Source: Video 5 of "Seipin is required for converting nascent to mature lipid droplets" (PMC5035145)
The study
Lipid droplets are the cell's fat stores and form from the endoplasmic reticulum (ER). Seipin is an ER membrane protein implicated in this process, but its role was unclear. The authors remove seipin from Drosophila and human cells, feed the cells oleic acid to induce droplets, and film the early stages.

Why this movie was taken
It compares living human SUM159 mammary carcinoma cells with seipin (left, "Control", wild type) and without it (right, "Seipin KO", CRISPR/Cas9 knockout). Red is cherry-LiveDrop, a membrane hairpin from the enzyme GPAT4 fused to mCherry, which can sit in the ER and on lipid droplet surfaces. Green is BODIPY 493/503, a neutral lipid dye; red and green overlap looks yellow. Oleic acid was added immediately before imaging. Spinning disk confocal, one frame every 10 s; the printed clock (min:sec) runs from 00:00 to 25:30. No scale bar is visible in the frames shown.

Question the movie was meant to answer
After oleic acid is added, how do the LiveDrop and BODIPY signals change over time in each cell, and do the two cells differ?

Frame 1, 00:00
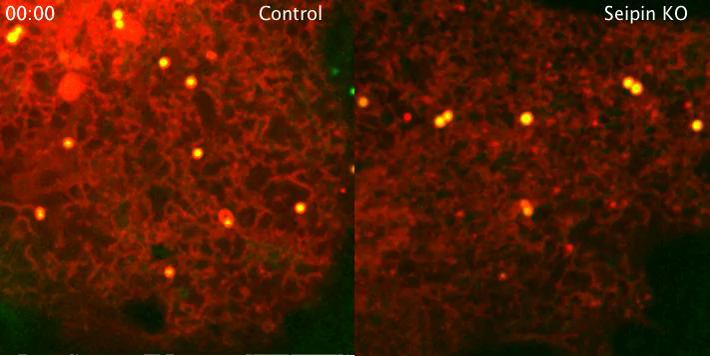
Both cells are at baseline: each has a continuous ER and a few fat stores made before the oleic acid could act. LiveDrop, a hairpin that inserts into the membrane without crossing it, lies mostly in the ER, tracing a net of tubules that is open toward the control cell's edge. About ten droplets in the control and fewer in the knockout have a BODIPY-stained core with LiveDrop on or around it, so droplets carrying LiveDrop can exist without seipin.

From other work, cells activate oleic acid to oleoyl-CoA, and ER enzymes, finally DGAT1 and DGAT2, build it into triglyceride. This oil collects between the two ER leaflets as a lens, then buds toward the cytosol under a phospholipid monolayer. LiveDrop can move from bilayer to monolayer, so it should mark new droplets early, while BODIPY reports whether they fill with oil. The test is whether losing seipin alters either step.

The knockout ER also holds small LiveDrop spots with little BODIPY; these could be tiny droplets, ER accumulations or mCherry in lysosomes. The control's large LiveDrop bodies without BODIPY are probably membrane or protein accumulations rather than fat. With one cell per genotype, differences in ER texture may reflect expression level or focal plane.

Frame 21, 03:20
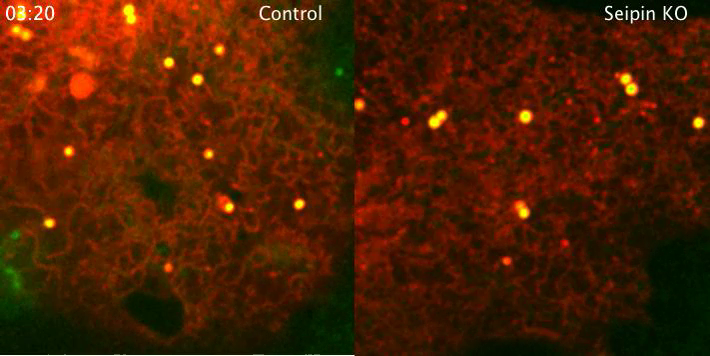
Both cells are still in the lag before a wave of new droplets: over 200 seconds they mostly keep the stores they began with. Oleic acid must first be taken up, activated and esterified, and triglyceride probably has to accumulate between the ER leaflets before it separates into lenses. BODIPY rises in the control ER while LiveDrop falls by about a tenth. The dye also brightens outside that cell and LiveDrop fades across it, so dye loading and mCherry bleaching explain the shift at least as well as early oil.

One control spot near the bright ER region, mainly LiveDrop at first, gains BODIPY by about 01:40 and is strongly stained by 02:50. It may be filling with oil, or a droplet may have moved into focus. In the knockout, a faint lower spot brightens only near the end, with the same ambiguity, and a tiny LiveDrop spot appears against one older droplet by about 02:40. The knockout's older droplets remain BODIPY-positive, so storage persists without seipin.

The control's ER is also being displaced. A LiveDrop-free, BODIPY-poor space near the cell edge enlarges, a round one appears beside it at about 01:30 and shrinks away by 03:20, and a third opens deeper in the ER. The rounded edge spaces are probably vacuoles or folds of the membrane rather than fat.

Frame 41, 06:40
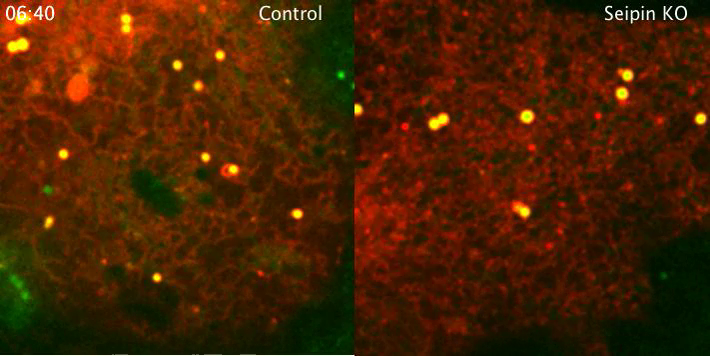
The control is leaving the lag phase, while the knockout shows no matching change. From about 05:30 to 06:40 tiny LiveDrop spots appear among the control's peripheral tubules and stay near the same places for a minute or more, which makes chance bright points in the ER unlikely. Many already have a faint BODIPY signal, so they are probably nascent droplets concentrating the hairpin as oil collects. One older peripheral control droplet looks as if it fills, but it was BODIPY-positive at 00:00, dimmed by about 03:00 and recovered by 05:20, so it is more likely to be moving through focus. Another control droplet dims near 05:30–06:10 and then recovers.

The knockout ER holds scattered LiveDrop spots with little BODIPY, as it did at the start, and its texture has not clearly changed. One tiny LiveDrop spot beside an older droplet persists and begins to carry BODIPY, a possible exception. Its lower spot comes and goes, so its earlier brightening was probably focal movement. Two knockout droplets that had been touching separate, so they had not fused. An isolated older droplet is now about 15% wider in BODIPY than at 00:00 and its LiveDrop rim has also widened, consistent with oil reaching it.

Beside one control droplet, LiveDrop outlines a BODIPY-poor ring, probably membrane around another compartment. The large ER-free space at the control's edge closes from about 05:20, so it was transient.

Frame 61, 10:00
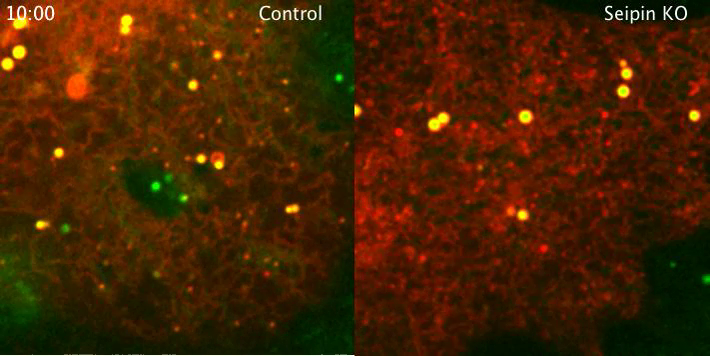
The control cell is now in its wave of droplet formation. Its small LiveDrop spots, first visible around 05:30–06:40, keep accumulating among the ER tubules, and by 10:00 dozens are spread through the periphery. The BODIPY signal at a typical spot nearly doubles between 06:40 and 10:00, and about four in five spots now carry it. This strengthens the reading of nascent droplets: triglyceride is probably separating into lenses at many ER sites, with LiveDrop concentrating on their surfaces while oil fills them. A focal shift could contribute, since two older droplets fade and the tubules blur, but it would not easily explain such a steady, widespread rise.

The knockout shows no comparable set. It already held many LiveDrop spots at the start, and BODIPY at these spots stays near background while the control's climbs. They could be oil foci too small or too poorly filled to stain; ER texture is an alternative. One spot beside an older droplet does keep both LiveDrop and BODIPY and stays attached as it moves. The isolated older droplet goes on widening slightly.

BODIPY spots without LiveDrop appear in the control's deep ER-free gap, which keeps enlarging. They may be droplets of an overlapping cell that lacks LiveDrop, so they should not be counted as new control droplets.

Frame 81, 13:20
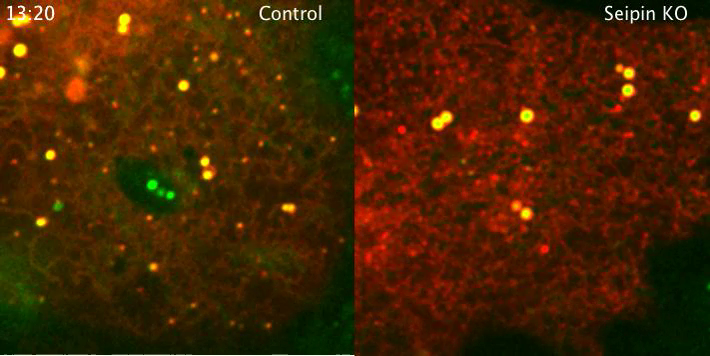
The control's wave of new droplets runs its course and gives way to filling, while the knockout shows no comparable wave. The number of spots rises until about 11:00–11:30 and then levels off; BODIPY at each spot climbs more slowly than before, and by 13:20 most carry both LiveDrop and BODIPY. That fits triglyceride from the ER feeding many scattered droplets at once. The spots stay small and separate, so growth by local oil supply explains them better than fusion of a few. The ER net looks fainter between them, but this fading began at 00:00 and did not speed up when droplets formed, so mCherry bleaching explains more of it than LiveDrop leaving for droplets.

In the knockout, LiveDrop spots stay mostly BODIPY-poor, with only a few faint dye-positive specks, and ER LiveDrop has risen by about a quarter since the start, perhaps through continued synthesis or a change in focus. This does not show that oil synthesis has failed: triglyceride could be dispersed in the ER or in foci below detection. Its older droplets keep oil cores inside clearer LiveDrop rims, and the small body beside one of them keeps both signals.

The control's ringed droplet moves beside another by about 12:10, but the two remain distinct, so this is contact without visible fusion.

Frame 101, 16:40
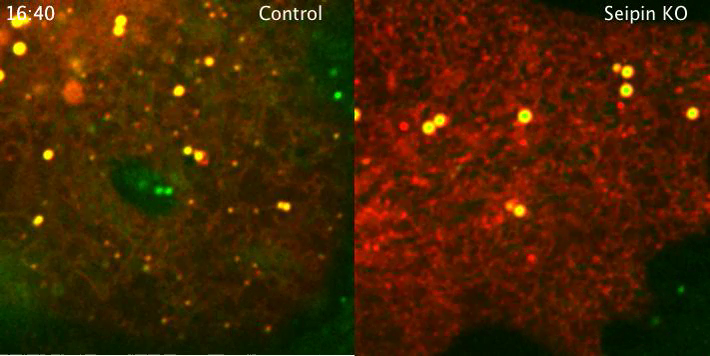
The control cell is maintaining the droplets it made earlier rather than making more. Its scattered small droplets persist, most with both LiveDrop and BODIPY, and neither their number nor the BODIPY at a typical spot rises much. Any further triglyceride is probably joining existing droplets, because an established oil phase is an easy sink. One peripheral droplet turns strongly BODIPY-positive between 14:30 and 15:00, but it is one of the older, already oil-filled droplets, and it brightens within a frame or so as it moves, so it has most likely returned to focus.

The knockout still shows no comparable wave. LiveDrop stays in a dense ER that looks more streaked by 16:40, which could reflect ER rearrangement or a focal shift. A pair of faint BODIPY specks stays in the same region for some minutes without becoming lasting droplets, so most early oil foci are not visibly maturing. The small body beside one older droplet is the exception: its BODIPY keeps strengthening. The older droplets keep LiveDrop rims and BODIPY cores and are still enlarging, by a few per cent in width over this interval, showing that neither hairpin binding nor oil gain in established droplets strictly requires seipin.

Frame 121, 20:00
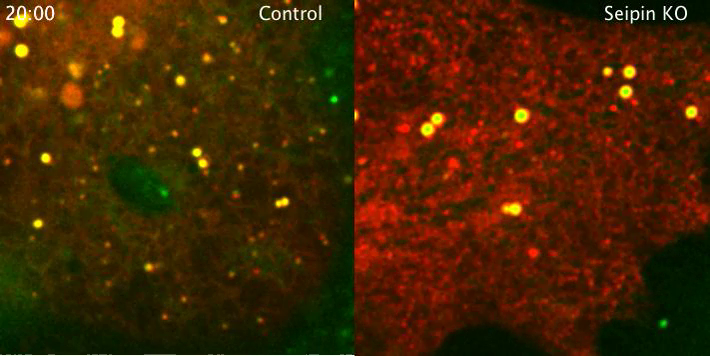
The control cell is holding its new droplets without a clear rise in number, while the knockout's ER still produces no matching population. One control droplet among the lower tubules brightens from about 18:50, but it is an older droplet that has dimmed and brightened repeatedly, so focus is the likelier cause. The ringed droplet and its neighbour part by about 18:20, confirming contact without fusion. The ring itself has shrunk to a faint LiveDrop patch on one side of the droplet.

In the knockout, LiveDrop-rich, BODIPY-poor spots become somewhat more conspicuous from 18:50, including a larger cluster, and almost none gains BODIPY. They may be ER accumulations, lysosomal mCherry or poorly filled oil foci. The exception is the small body that had sat against an older droplet since early in the movie: by about 18:40 it is strongly BODIPY-positive and has moved away as a separate droplet. So some filling is still possible without seipin, unless it was an older droplet coming into focus. Established droplets change contacts and have enlarged; the isolated one is now about 30% wider than at the start.

In other work, seipin traps triglyceride in the ER membrane and helps deliver it to growing droplets (PMC7857593). Losing that function could explain the difference, though one cell per genotype cannot prove it.

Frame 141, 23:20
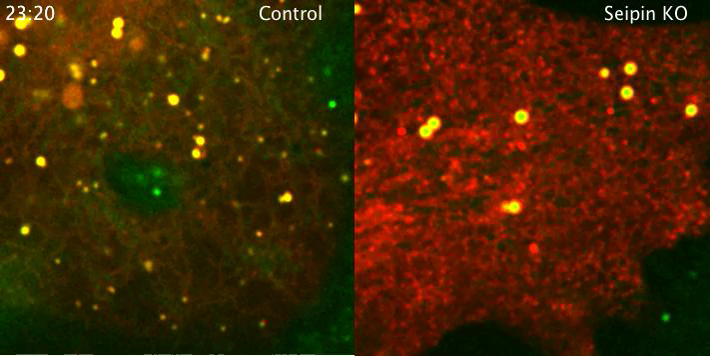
The control cell is maintaining its new droplets with little further filling. They persist as scattered small bodies, and many look richer in BODIPY relative to LiveDrop by 23:20. The BODIPY at a typical spot has risen only slightly, while LiveDrop has kept fading across the whole cell, so mCherry bleaching accounts for more of the shift than oil delivery. A neighbouring pair overlaps near 21:50, parts, swings around and touches again near 22:50, yet stays two droplets, so contact again ends without visible fusion. The lower droplet that brightened after 18:50 is dimmer again within this interval, so focus explains it better than filling. Extra BODIPY-only spots in the ER-free gap again probably belong to an overlapping cell.

The knockout ER still yields no comparable population. Its large LiveDrop cluster breaks up or changes shape, suggesting mobile or remodelling membrane rather than a maturing droplet. A few specks with some BODIPY last for minutes but stay faint, so small oil foci may exist without filling efficiently. The small droplet that moved away from its older neighbour stays separate and keeps BODIPY. The established droplets change little in width, so their earlier enlargement has slowed.

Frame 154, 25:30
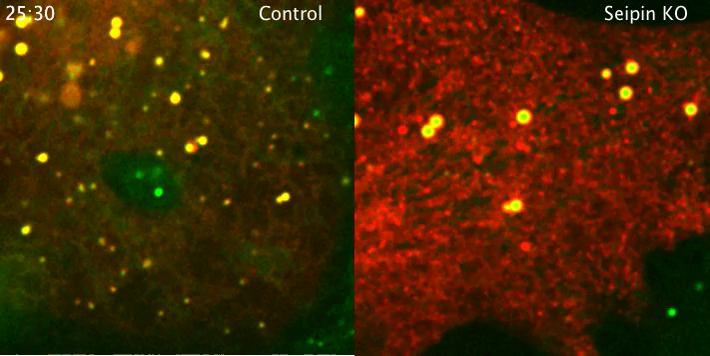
Both cells end in the states they reached earlier: the control maintains a scattered population of small droplets, while the knockout still has no comparable set. In the control, many bodies carry both LiveDrop and BODIPY without increasing in number. A droplet that brightens only by 25:30 lies where a blurred one had hovered for minutes, so it is probably an older droplet returning to focus rather than a new one filling. The mobile pair draws together by 23:40 and separates again, so contact still brings no visible fusion. A LiveDrop-rich, BODIPY-poor patch beside one member is probably what remains of the earlier ring.

The knockout's older droplets keep their oil and LiveDrop rims, even where they touch, and its one newly filled small droplet remains separate. Two round LiveDrop bodies persist without gaining BODIPY, which favours stable accumulations or lysosomes over filling droplets. The finer ER spots still show almost no BODIPY and could hide tiny nascent droplets.

Overall, seipin loss seems to spare hairpin binding and continued oil gain in established droplets but to impair maturation of most new ones, probably by hindering triglyceride transfer from the ER. One cell per genotype cannot establish this.

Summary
Cells store fatty acids by making triglyceride in the ER. From other work, the oil separates into lenses that bud as monolayer-coated droplets, and seipin traps triglyceride and helps deliver it to growing droplets (PMC7857593). At 00:00 both cells hold a few BODIPY-positive droplets, and LiveDrop lies mainly in the ER. Both make few new droplets for about five minutes, probably while oleate is taken up and esterified. From about 05:30 the control produces scattered LiveDrop spots that gain BODIPY; dozens are present by 10:00, and their number levels off by about 11:30. It then maintains them, with BODIPY per spot rising only slowly after 13:20. The knockout makes no comparable population: it has many LiveDrop spots from the start, and BODIPY at them stays near background throughout. One small body beside an older droplet is an exception, becoming strongly BODIPY-positive and separate by about 18:40. Older droplets enlarge in both cells. Seipin loss therefore probably impairs maturation of new droplets more than storage in existing ones.

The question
The movie answers this largely for these two cells. In the control, LiveDrop shifts from an ER net (00:00) to discrete spots, and the share of spots carrying BODIPY rises from about three in five at 06:40 to four in five at 10:00, persisting to 25:30. In the knockout, LiveDrop stays mostly in the ER and in BODIPY-poor spots, of which fewer than one in four ever passes the same BODIPY threshold. Its cause is less clear: the knockout could start few droplets, or start many that remain too oil-poor to detect. Its crowded LiveDrop spots leave the second possible but do not prove it. One cell per genotype, focus changes and unequal expression also limit the conclusion.

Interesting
1. Older droplets enlarge with or without seipin. The knockout's isolated droplet widens by about 30%, mostly before 20:00, and its LiveDrop rim widens too; control droplets widen in BODIPY by a similar or larger fraction. Oil may reach established droplets without seipin, or local synthesis may feed them. In other human seipin-knockout cells, droplets become tiny or supersized (PMC7857593). Confidence is moderate for the knockout and lower for the control, because BODIPY saturates and its rim is unresolved. Three-dimensional volume tracking with labelled oleate, with and without DGAT inhibitors, would test this.

2. ER LiveDrop halves in the control but rises by about half in the knockout. The control's fall begins at 00:00, before new droplets, and does not speed up clearly as they form, so bleaching explains it better than movement of the hairpin onto droplets. The knockout's rise could be continued synthesis, focus or cell shape. Confidence is high for the difference and low for the cause. Matched imaging without oleate and photoactivated LiveDrop would separate these.

3. Droplets in both cells touch and part without visible fusion, including control pairs and the knockout pair separated by 06:40. Their coats may resist coalescence even without seipin. Confidence is high for separation, low for mechanism. Fast volumetric imaging and dye-transfer assays could detect oil exchange during contact.

